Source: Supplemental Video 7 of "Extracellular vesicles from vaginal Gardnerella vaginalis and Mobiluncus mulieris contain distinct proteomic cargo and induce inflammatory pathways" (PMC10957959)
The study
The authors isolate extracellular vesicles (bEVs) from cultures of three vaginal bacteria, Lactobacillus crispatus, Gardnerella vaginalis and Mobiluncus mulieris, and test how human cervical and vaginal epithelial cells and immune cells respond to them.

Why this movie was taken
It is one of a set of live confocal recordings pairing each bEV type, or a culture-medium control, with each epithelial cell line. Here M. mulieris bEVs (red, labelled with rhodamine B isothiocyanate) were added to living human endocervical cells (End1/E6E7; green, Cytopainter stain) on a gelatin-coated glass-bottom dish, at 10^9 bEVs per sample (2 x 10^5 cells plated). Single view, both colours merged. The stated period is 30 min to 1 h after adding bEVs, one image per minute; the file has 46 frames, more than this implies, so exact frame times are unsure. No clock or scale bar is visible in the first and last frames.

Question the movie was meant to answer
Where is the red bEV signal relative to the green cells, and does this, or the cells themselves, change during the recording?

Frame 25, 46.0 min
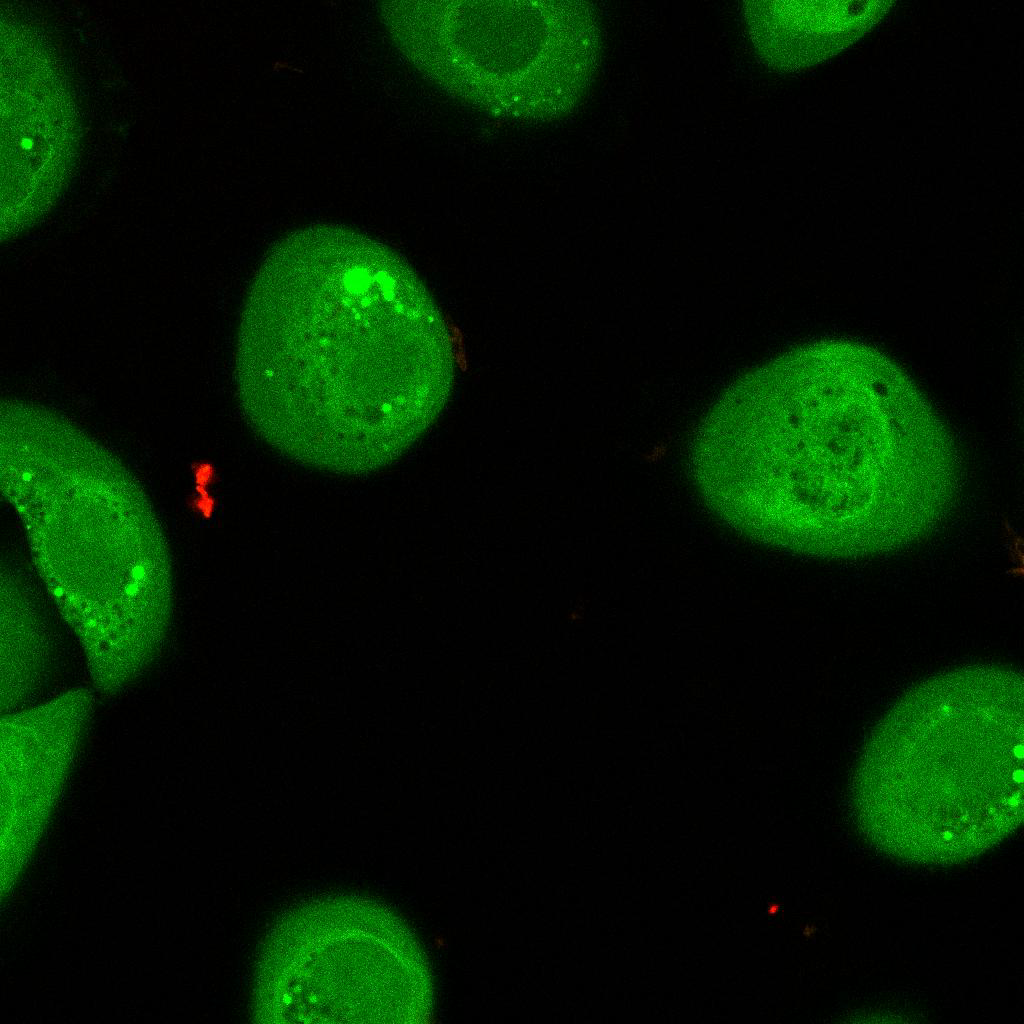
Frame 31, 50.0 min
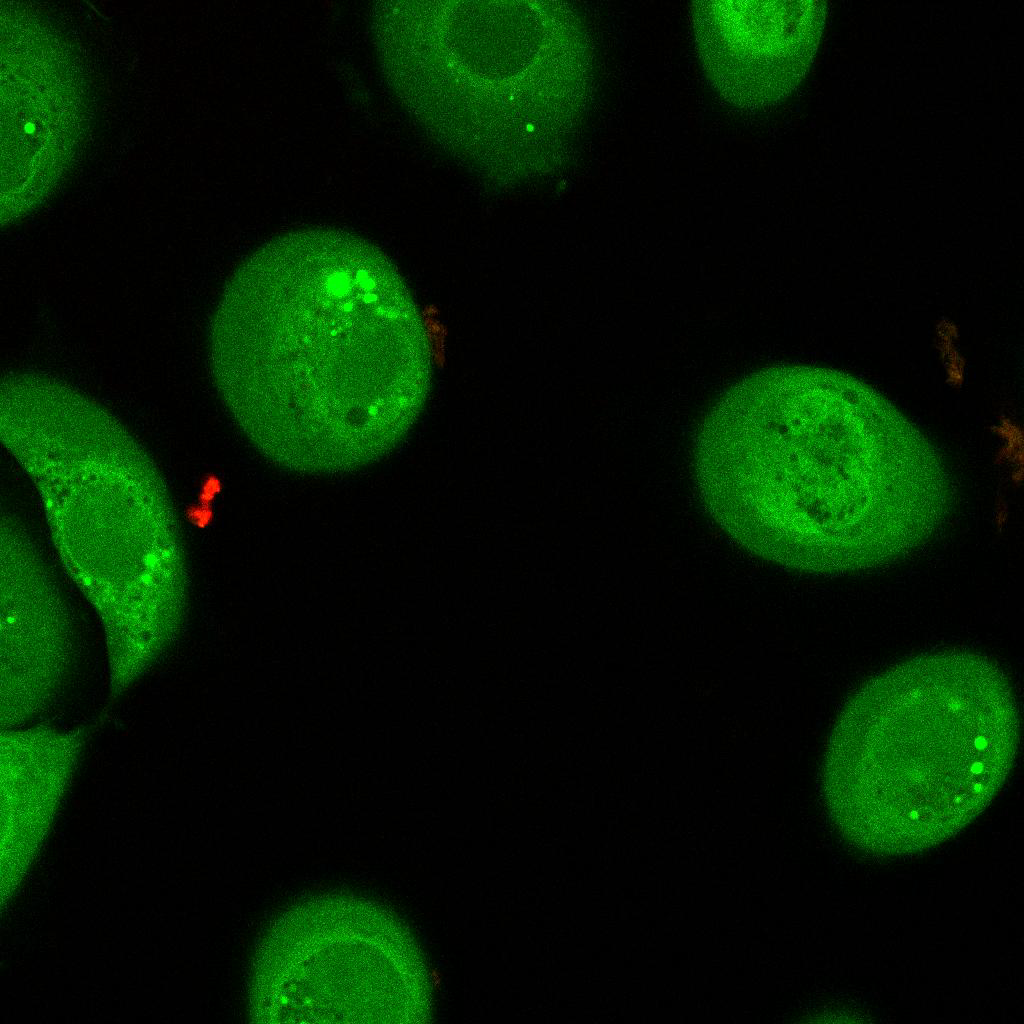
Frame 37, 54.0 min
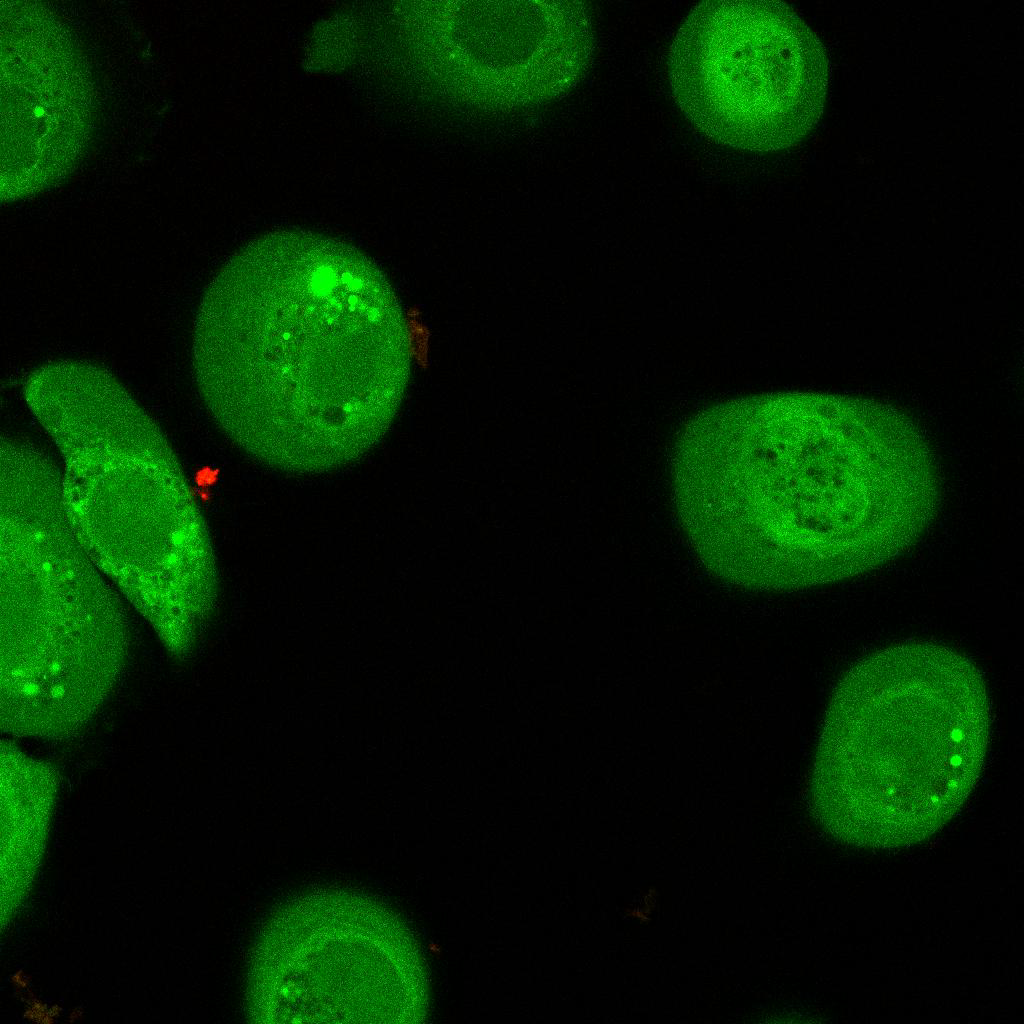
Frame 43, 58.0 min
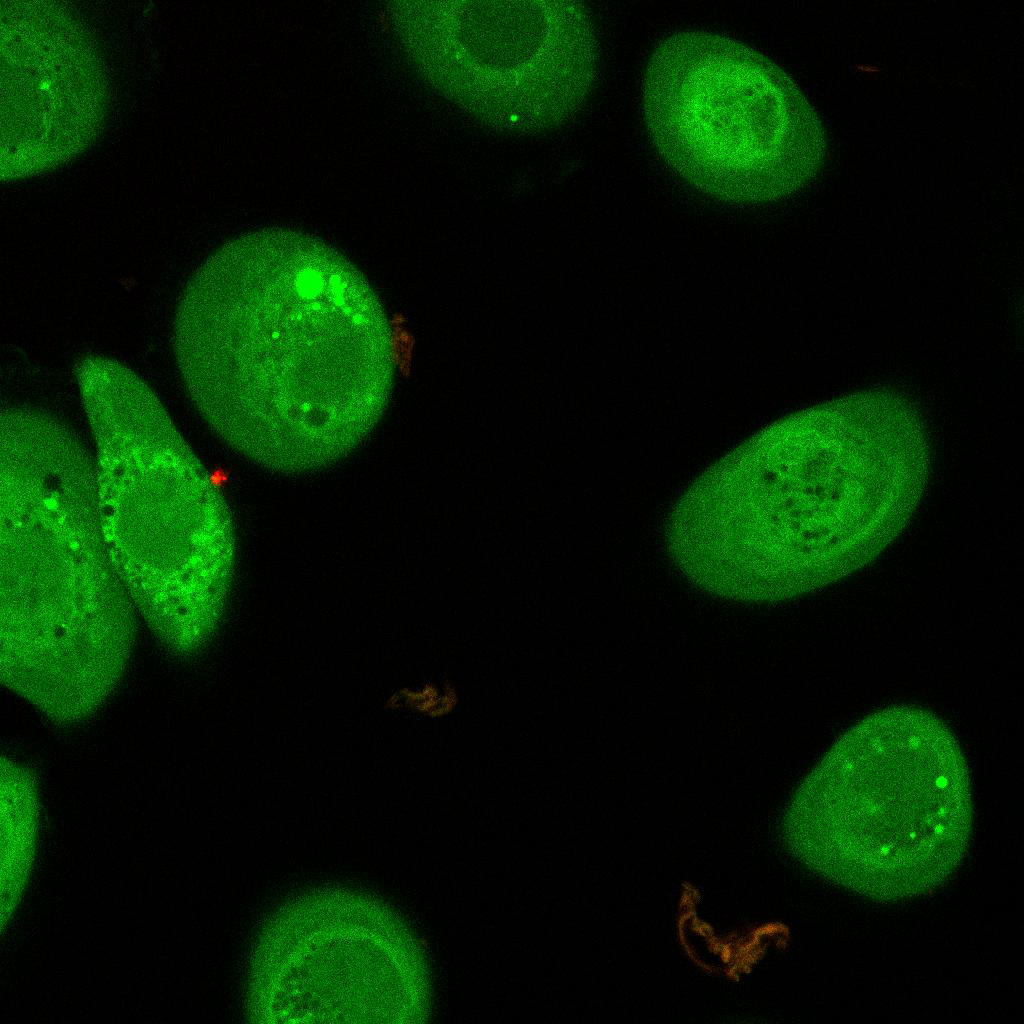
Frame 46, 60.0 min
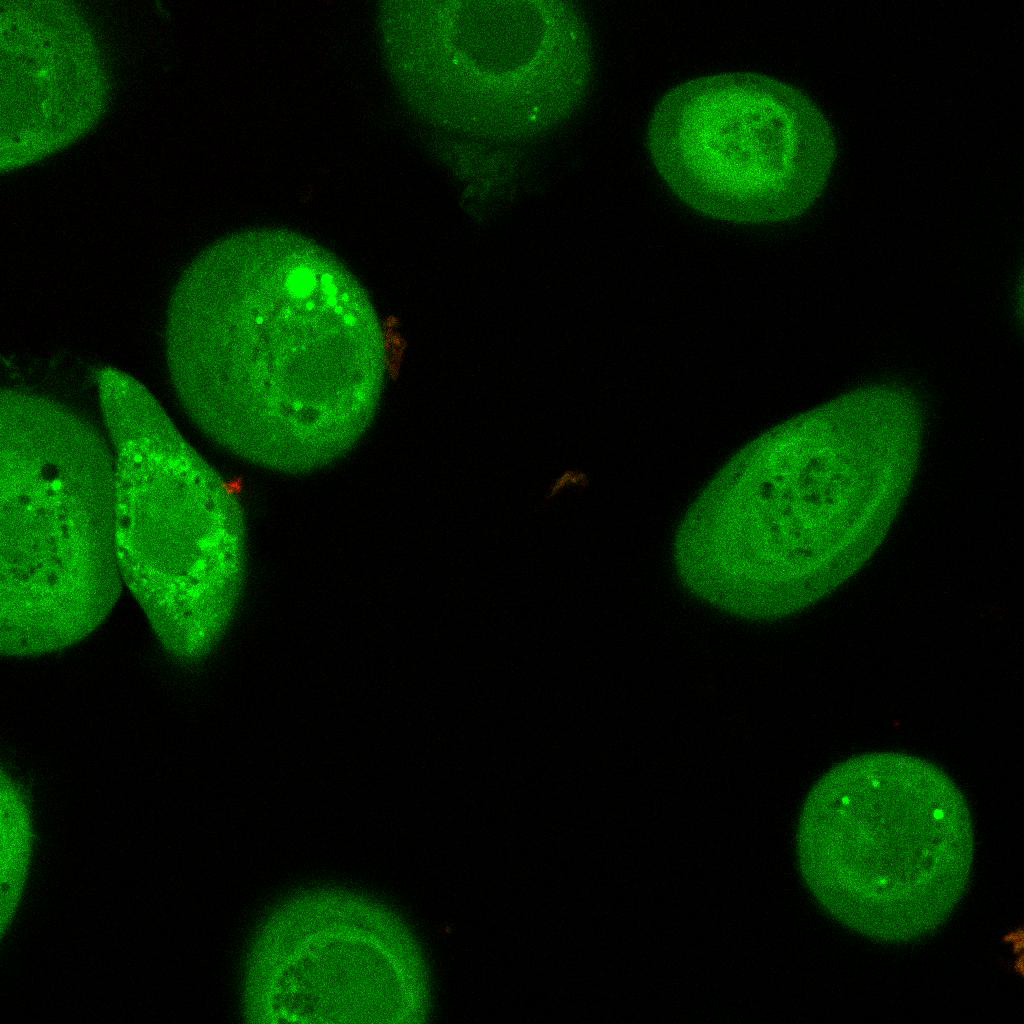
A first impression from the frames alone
A stable bEV aggregate loses most of its in-plane signal once a cell edge reaches it. The frames show the aggregate holding its two-lobed form for about 20 min while isolated. From about 51-52 min the left cell's edge meets it, the near lobe breaks into specks, the far lobe shrinks, and a small remnant moves with the cell front. The earlier notes put the remnant at about one-eighth of the starting rhodamine signal, while the central cell's clump stays visible, so general bleaching is unlikely. Onset at contact suggests mechanical or cell-surface handling: tipping, fragmentation, slipping under the lamella or early engulfment. No rhodamine is evident deeper in the cell, so internalisation is not shown. This is the only clear contact-dependent change in bEV material in the movie.

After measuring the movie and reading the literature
Vesicle clump dims as cell edge arrives
In one event in one movie, a clump of dye-labelled bacterial vesicles stayed unchanged until a crawling human cell came close, swung round, and then lost about nine-tenths of its signal in the imaged plane in two steps as the cell edge reached it; whether it was lifted, broken up or taken in cannot be told from a single plane.

Not tested, and not testable on these files: whether the clump rose, sank, broke up or was taken in. There is no z-stack, membrane marker, quencher or inhibitor, and this is one event (1 aggregate, 1 cell, 1 movie).

What is seen is clear. A bright two-lobed clump of rhodamine-labelled Mobiluncus vesicles lies on gelatin while a cell advances from the left. Its signal was flat for 33 frames (133k-162k), then fell to 16k, one ninth, in the last 13. The first reader's observation is right. Bleaching and repeated frames do not explain it, and green sharpness is steady, though the central cell's clump grew brighter late, so a local height change is not fully excluded.

The timing needs correcting. The clump was still through frame 27, then swung by about 45 degrees at frames 28-29 with no loss of light, when the bright cell edge was still 12-26 pixels away and only a dim halo was near. Loss began at frame 34, after the bright edge arrived, in two steps: near lobe first, far lobe after frame 41. The remnant moved with the edge but more slowly. Displacement and loss are separate; an unseen protrusion or flow could have started the swing.

Three aggregates measured in sister movies give a mixed answer, and none repeats the full sequence. In Video 1 a larger clump fell to a tenth and then regained half its peak inside a cell outline; but half of that fall came before the cell covered it. In Video 9 signal held while a cell surrounded the clump and faded only later, without recovery. In Video 4 a cell edge abutted a clump that neither moved nor dimmed. So in-plane loss can be reversible, in 1 of 2 covered clumps, and contact is not sufficient. The likeliest account here, about 60%, is that the cell margin shifted the clump out of the plane, with some fragmentation. Internalisation is not shown; no deeper red was found.

The paper cites these videos for rapid endocytosis but does not describe or quantify this event. Fig. 3d shows fixed cells only. Supplemental Fig. 2 places this movie's first frame under Ecto although the video is captioned endocervical, so the cell line is uncertain.

The nearest known result is migrating cells touching and engulfing exosome deposits within 1-20 minutes (PMC7190671); spreading cells also clear particles and debris, though not large flocculates (PMC5691206). What is left is one unproven case with a bacterial vesicle clump, and a caution that single-plane red does not measure uptake.

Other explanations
Completed engulfment or dispersal into the cell in this clip (about 15%, may overlap with the best explanation): in Videos 1 and 9 (2 of 3 other aggregates measured) the clump ends inside a cell outline, but here no deeper red is found and the remnant stays at the edge.
Fragments shed into medium or onto gelatin (about 15%): specks at frames 34-36 fit; fragments were not followed.
Movement or tilt unrelated to the cell, by flow or chance (about 7%): the swing preceded clear edge contact; loss timed to the edge argues against.
Bleaching or focus drift (about 3%): flat signal and steady green sharpness argue against; the rise in the central clump means a local height change is not fully excluded.
Contact alone always causes loss: contradicted by Video 4, 1 of 1 aggregate there: 116k-123k while the edge abutted it (fr 6-12) and 109k-128k afterwards.
Acid quenching: not tested; RBITC is not known as strongly pH-quenched (established knowledge).

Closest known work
Nearest, opened: PMC7190671. Migrating HT1080 cells touch substrate-bound exosome deposits with filopodia, move over and engulf them, 1-20 min from contact to uptake, median 6 min (58 uptake events). Same: vesicle deposit on the substrate, cell contact, disappearance in minutes. Differs: host exosomes, cancer cells, pH reporter showing uptake. Left as new here: one unproven event with a bacterial vesicle clump and an epithelial cell, with a swing before visible edge contact.
PMC5691206 (opened): spreading cell sheets clear adsorbed microparticles and debris by phagocytosis and it cites single cells vacuum-cleaning nanoparticles; large flocculated particles could not be internalised, which speaks against uptake of large clumps.
PMC10431708 (opened): cancer cells pinch and erase fibroblast tracks below them, with mechanism shown; tubular tracks.
PMC2699028 (opened): bead phagocytosis by epithelial cells, intensity falls from acid-quenched FITC; no migration.
PMC4311695 (abstract only): epithelial cells on nanorod-decorated substrates, no significant internalisation; a counter-case.
PMC7034238, PMC7015872, PMC7033168 (abstracts only): bacterial vesicle uptake by host cells.

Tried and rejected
Repeated frames, bleaching and global defocus as explanations. Red deeper in the left cell: none found, but that exact measure had no positive control; simple thresholding does see in-cell red in Videos 1 and 9. Central-cell clump as a control: too dim and threshold-dependent; it did not fade, and in fact rose late. Video 4 upper-right window: tracker switched objects and one left the field; discarded. Video 9 as a clean analogue: rejected, since signal held during covering and then became a blur over the nucleus, likely out of focus. Video 1 as a clean analogue: only partial, since about half the fall preceded covering and recovery was to half. Contact as a sufficient cause: rejected by Video 4. A check opened an irrelevant paper.

